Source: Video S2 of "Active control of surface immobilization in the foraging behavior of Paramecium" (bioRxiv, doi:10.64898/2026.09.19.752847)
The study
The authors use Paramecium tetraurelia (homozygous strain 51), a freshwater single-celled swimmer that feeds on bacteria. They ask why and how cells sometimes stay in place on surfaces, using long-term tracking, changes of medium, mutants, high-speed imaging, flow measurement and simulation.

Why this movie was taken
It is part of the first description of cells in their ordinary culture medium, a wheatgrass infusion containing Klebsiella pneumoniae bacteria. Growing cells (logarithmic phase) were placed in a drop between two glass slides about 520 µm apart, and cells located at a glass surface were viewed more closely. The matching still figure was taken with a 40× objective on an inverted microscope, so probably this movie was too. Images are greyscale, with no fluorescent marker described. Printed labels give the surface: the movie opens with "Bottom" and ends with "Top", apparently clips shown one after the other. No clock or scale bar is visible in the first and last frames, and the frame interval is not stated. Many frames seem to be duplicates.

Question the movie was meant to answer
What activity, if any, can be seen in and around cells located at the bottom and top glass surfaces?

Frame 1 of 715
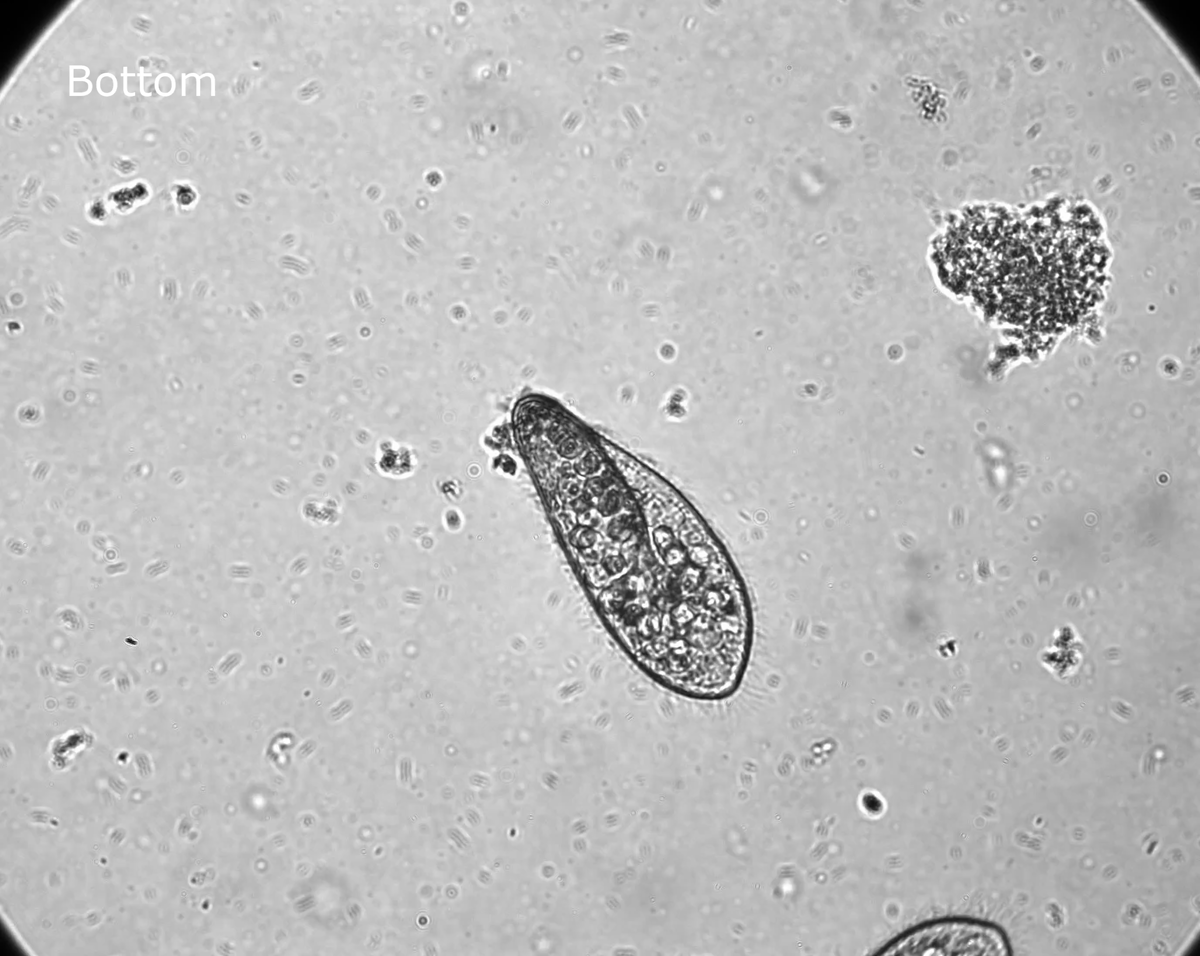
This is *Paramecium tetraurelia*, a single cell that swims and feeds with cilia. In other work, its body cilia beat in metachronal waves that drive helical swimming, while denser oral cilia draw bacteria down the oral groove to the cell mouth. There they are packed into food vacuoles, which acidify, digest the bacteria and circulate with the cytoplasm. Calcium entry through ciliary channels reverses the beat when the cell hits an obstacle, whereas touch can also quiet the cilia, letting a cell linger on a surface (PMC8208649). The movie asks what cilia, surrounding fluid and cytoplasm are doing in cells at the glass.

The cell at the bottom glass looks intact and well fed. A smooth pellicle encloses cytoplasm crowded with round vesicles, many probably food vacuoles, as expected in growing cells among *Klebsiella*. A curved fold from the narrow end to mid-cell is probably the edge of the oral groove, making that end the anterior. Cilia fringe the flanks and stand out most at the broad posterior. Clumped particles, perhaps bacterial aggregates, lie against the anterior, though contact does not prove attachment. Small rods around the cell are probably bacteria, suspended or settled on the glass, and a second cell is partly in view. One frame cannot show whether the cell is holding still, or whether its cilia are beating.

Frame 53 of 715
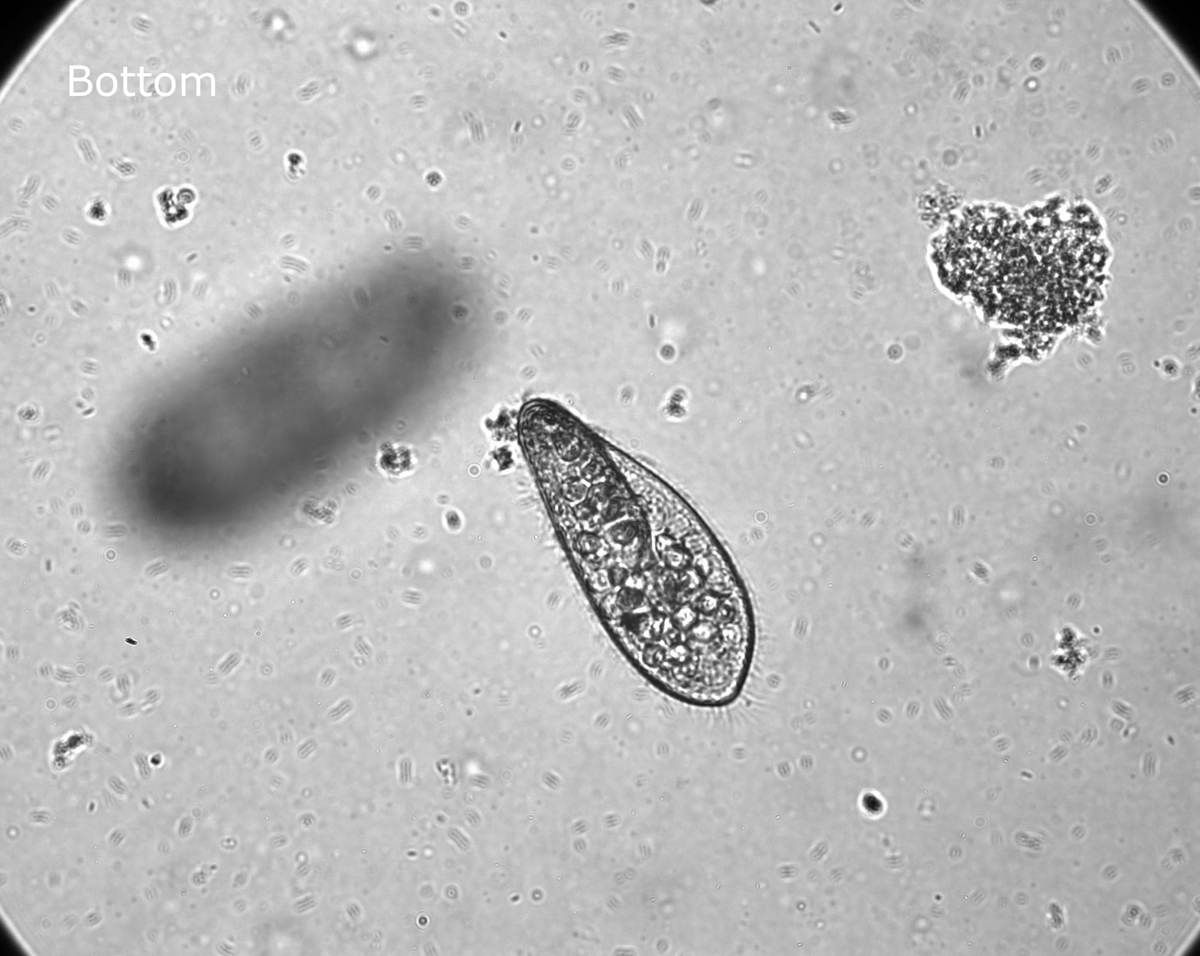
The cell is holding station at the glass while its cilia keep pumping. Its body shifts by only about 1-2% of its length, yet a particle beside the anterior is carried back along one flank and past the posterior, where it slows. Another fragment drifts in from a distance toward the anterior. Intake from the front and discharge behind suggest that body cilia are still beating in the forward-swimming direction, with contact or adhesion probably balancing the thrust; individual strokes are not resolved. This current could bring bacteria toward the oral groove, although no ingestion is visible. Many rods around the cell never move, so they are probably fixed to the glass, and the whole field is not simply drifting.

Inside, the vesicles change neighbours, consistent with cytoplasmic streaming (cyclosis) circulating the vacuoles. The clumps at the anterior stay there, whether trapped or attached.

The second cell leaves, and another passes out of focus, probably swimming above the glass, so not all cells here are stationary.

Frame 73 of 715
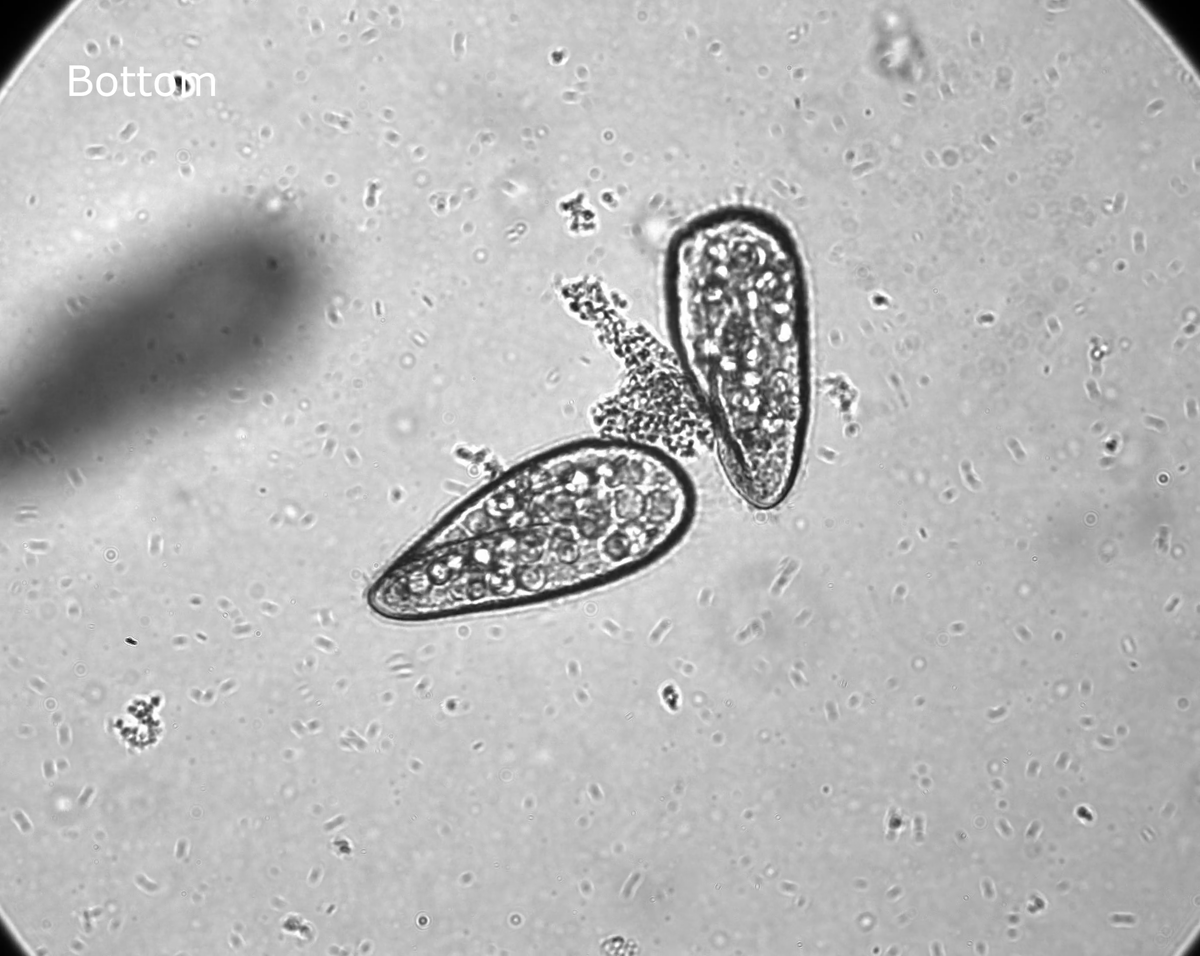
The anchored cell keeps drawing fluid toward its anterior. Two fragments lying well ahead of it creep closer while nearby surface-bound rods stay put, which strengthens the case for a sustained ciliary current. Its position and heading barely change even as a blurred neighbour swims past and a sharper one arrives nearby, so holding station looks like this cell's own state, distinct from the fast swimming around it.

The movie then cuts to another field, also at the bottom, where two vacuole-packed cells flank a granular clump, probably aggregated bacteria. These cells are less fixed. One slides anterior-first by a fraction of its length, and the other pivots, with its narrow anterior end, bearing the probable oral groove fold, beside the clump. Slow gliding and turning suggest propulsion continues against weak or intermittent hold on the glass. The clump may favour lingering by offering food or a physical obstacle, but neither attachment nor feeding is shown. A third cell swims by, out of focus.

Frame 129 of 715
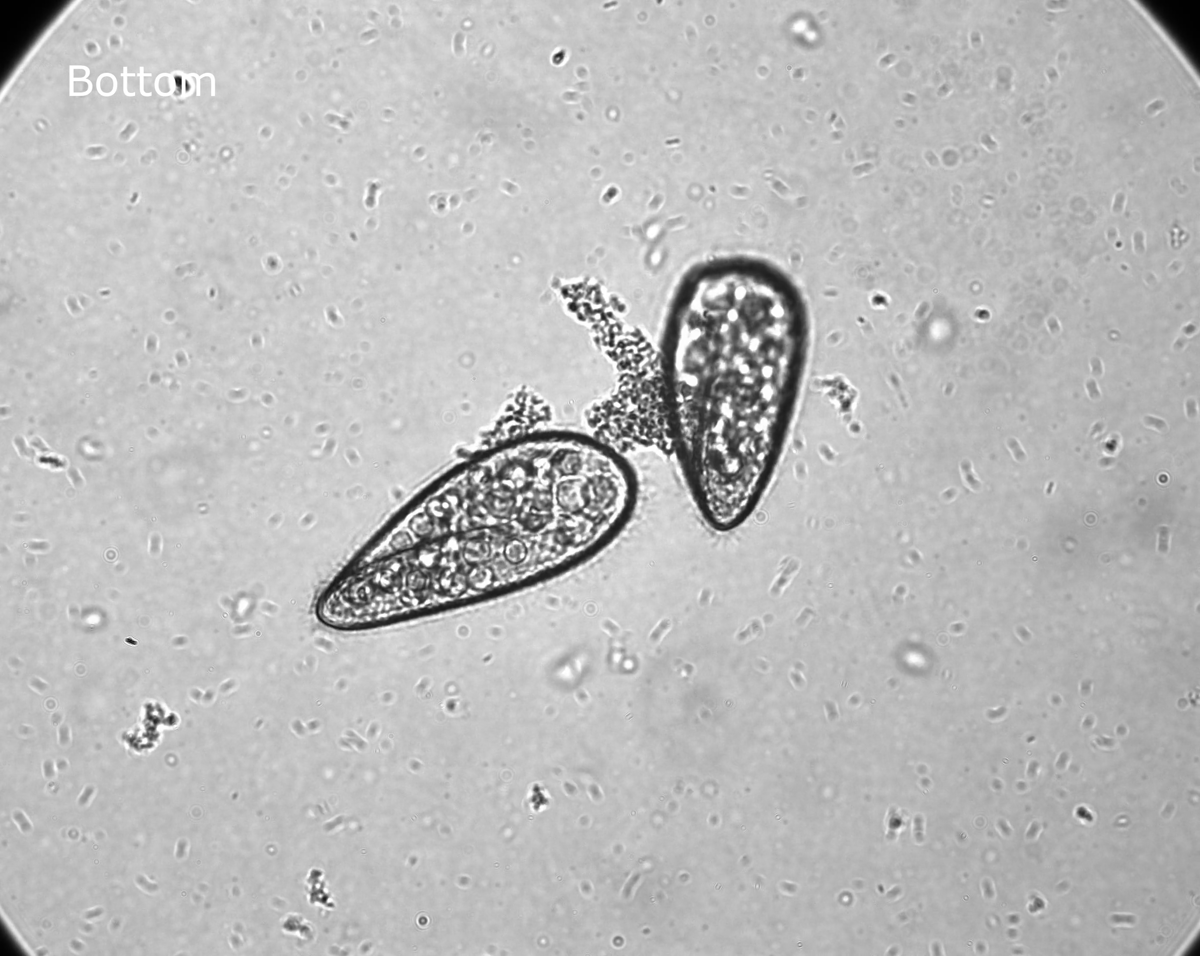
Both cells now linger beside the clump, but each is held differently. The cell leading away from the clump makes most of its anterior-first advance early, then nearly stops, shifting only slightly later. Its cilia evidently keep driving fluid during the stop, because a fragment off its flank travels steadily from beside the anterior toward the posterior. The halt therefore looks like restrained propulsion rather than ciliary arrest, though what restrains it is not visible.

Its neighbour creeps rather than holding either end. The narrow anterior slips toward the clump by about 15% of the body length, the posterior follows by a similar distance and loses focus, and the outline shortens by about 12%. This cell is probably sliding while it tilts its rear off the glass. The oral fold also becomes less distinct, suggesting some rolling, or the focus change alone. The clump's free end stays put as the cell's flank moves over its edge, so the clump is probably stuck to the glass.

More particles appear against the first cell's flank, perhaps delivered by ciliary currents or pushed out from beneath the cell. The vacuoles keep rearranging.

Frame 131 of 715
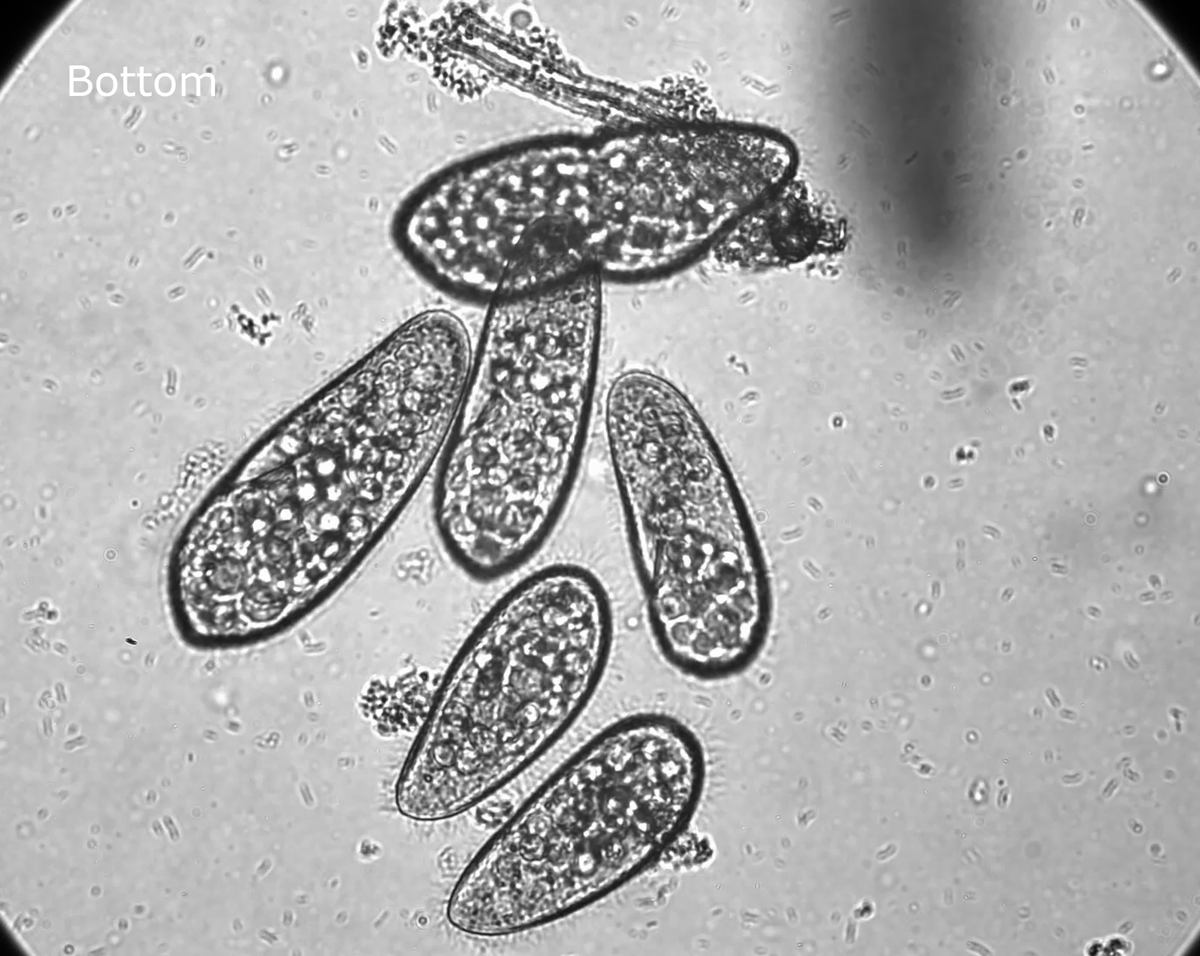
The movie cuts to a third field at the bottom glass, so the differences from the last frame are not behaviour. Here *Paramecium* cells are crowded around granular clumps and a fibrous strand, probably bacterial aggregates and plant debris from the infusion.

The cell against the strand is somewhat longer than its neighbours and carries a clear notch near mid-length. The notch lies mainly on one side, which suits an oral groove seen edge-on better than the ring-like furrow of transverse fission, but dividing or overlapping cells cannot be excluded from one frame. Another cell's narrow end shows through it, so these bodies overlap at different heights.

Three cells point their narrow, probably anterior, ends toward this site, while two lie beside smaller clumps facing away. Debris may therefore gather cells by food or contact without imposing one orientation. Ciliary fringes and packed vacuoles indicate intact, well-fed cells, but beating and holding cannot be judged yet. The large blurred shadow may be a cell well above the glass.

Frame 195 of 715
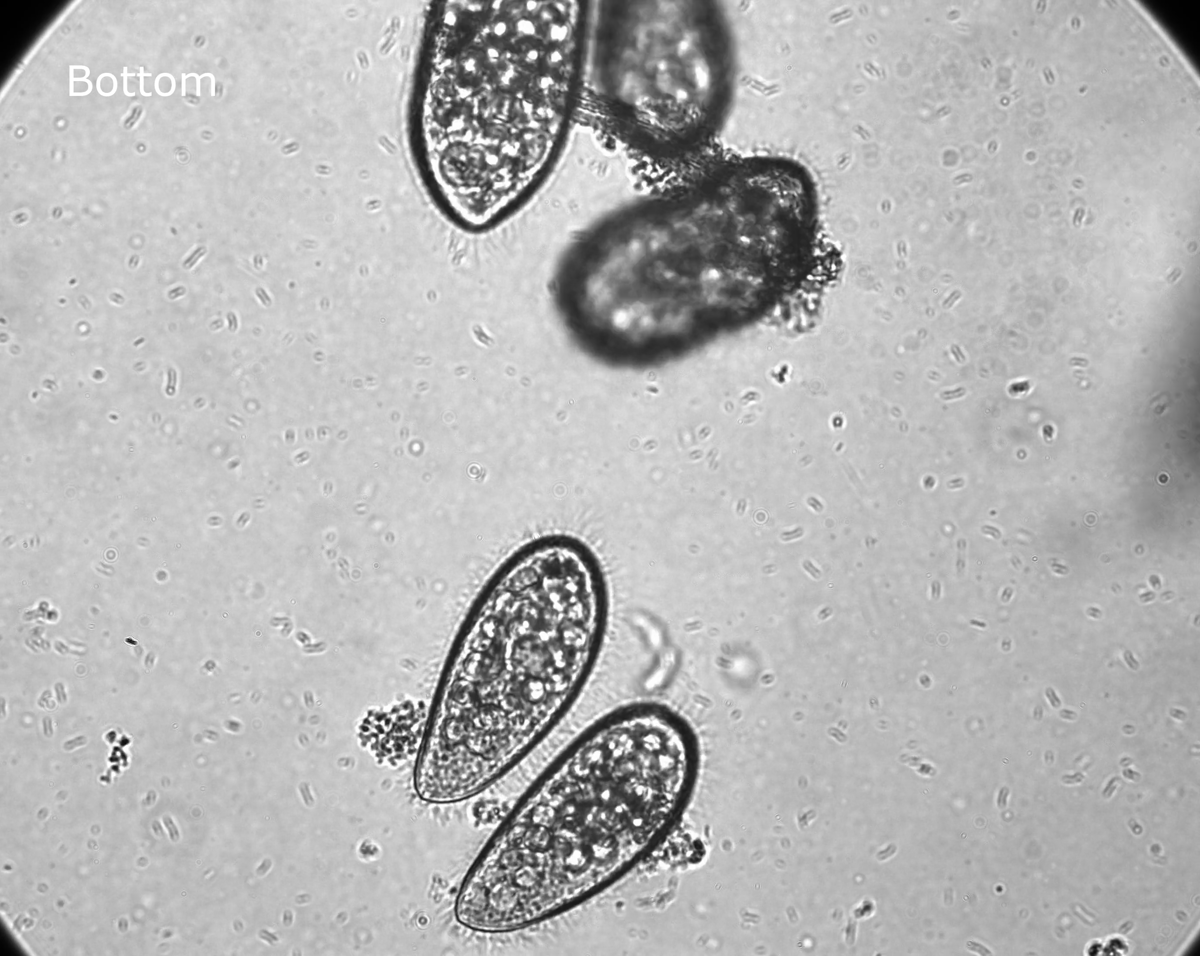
The cells at this site settle into different degrees of hold while ciliary pumping continues. Two cells glide anterior-first to the strand, passing the horizontal cell at a different height. The outer one slows sharply, then mainly swings its posterior, while the inner one glides on past the strand and blurs, so debris may catch some swimmers and only slow others. The horizontal cell keeps its probable anterior near the clump while its rear moves about three times as far, blurs and foreshortens, so it probably lifts its rear off the glass about a restrained front. Its one-sided notch fades early with no daughters separating, as expected of an oral groove turning out of view.

The two lower cells barely shift, yet a loose, strand-like fragment is drawn in to their anteriors, runs through the gap between them and emerges beyond their posteriors. That is the flow expected if body cilia keep beating in the forward direction on restrained cells. Their neighbour with the narrow anterior quickly leaves, so lingering near debris is reversible.

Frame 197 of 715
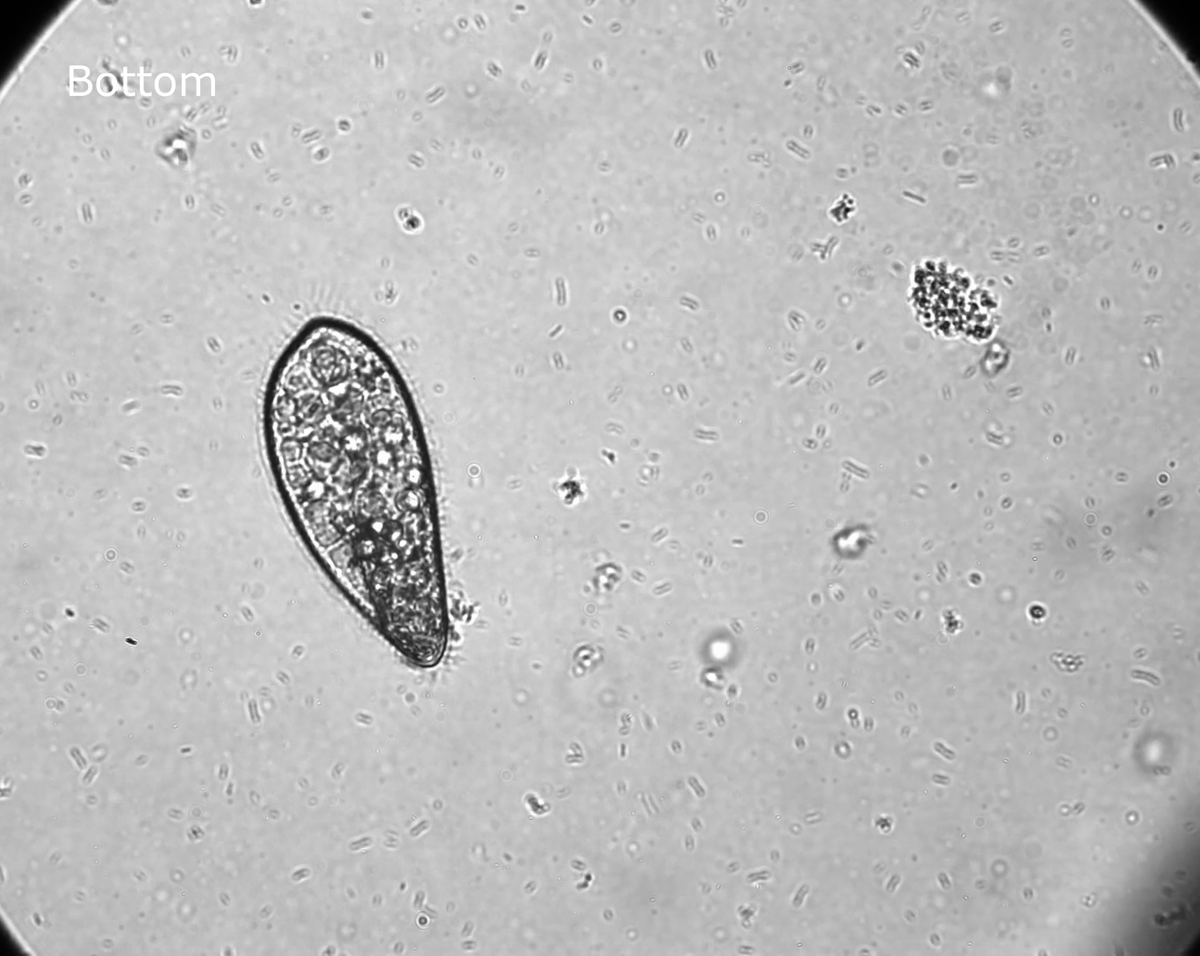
The movie cuts to a fourth field at the bottom glass, so the disappearance of the crowded cells is not behaviour. A single *Paramecium* lies here, with no large mass of debris around it. Only a small cluster of particles sits beside its narrow end, while the biggest granular clump, probably bacteria, lies several body widths away with no cell at it. If this cell proves stationary, a large clump or crowding would not be needed for lingering, though the small cluster could still matter.

Longer cilia stand out at the broad end, as expected for the caudal tuft, supporting the narrow end as anterior. A dark, sharply edged fold there is probably the oral groove. Large round vesicles, probably food vacuoles, fill the posterior half, fitting active feeding before this moment. The anterior outline is thinner and crisper than the rest, so that end may lie closest to the glass. Beating, flow and holding cannot yet be judged.

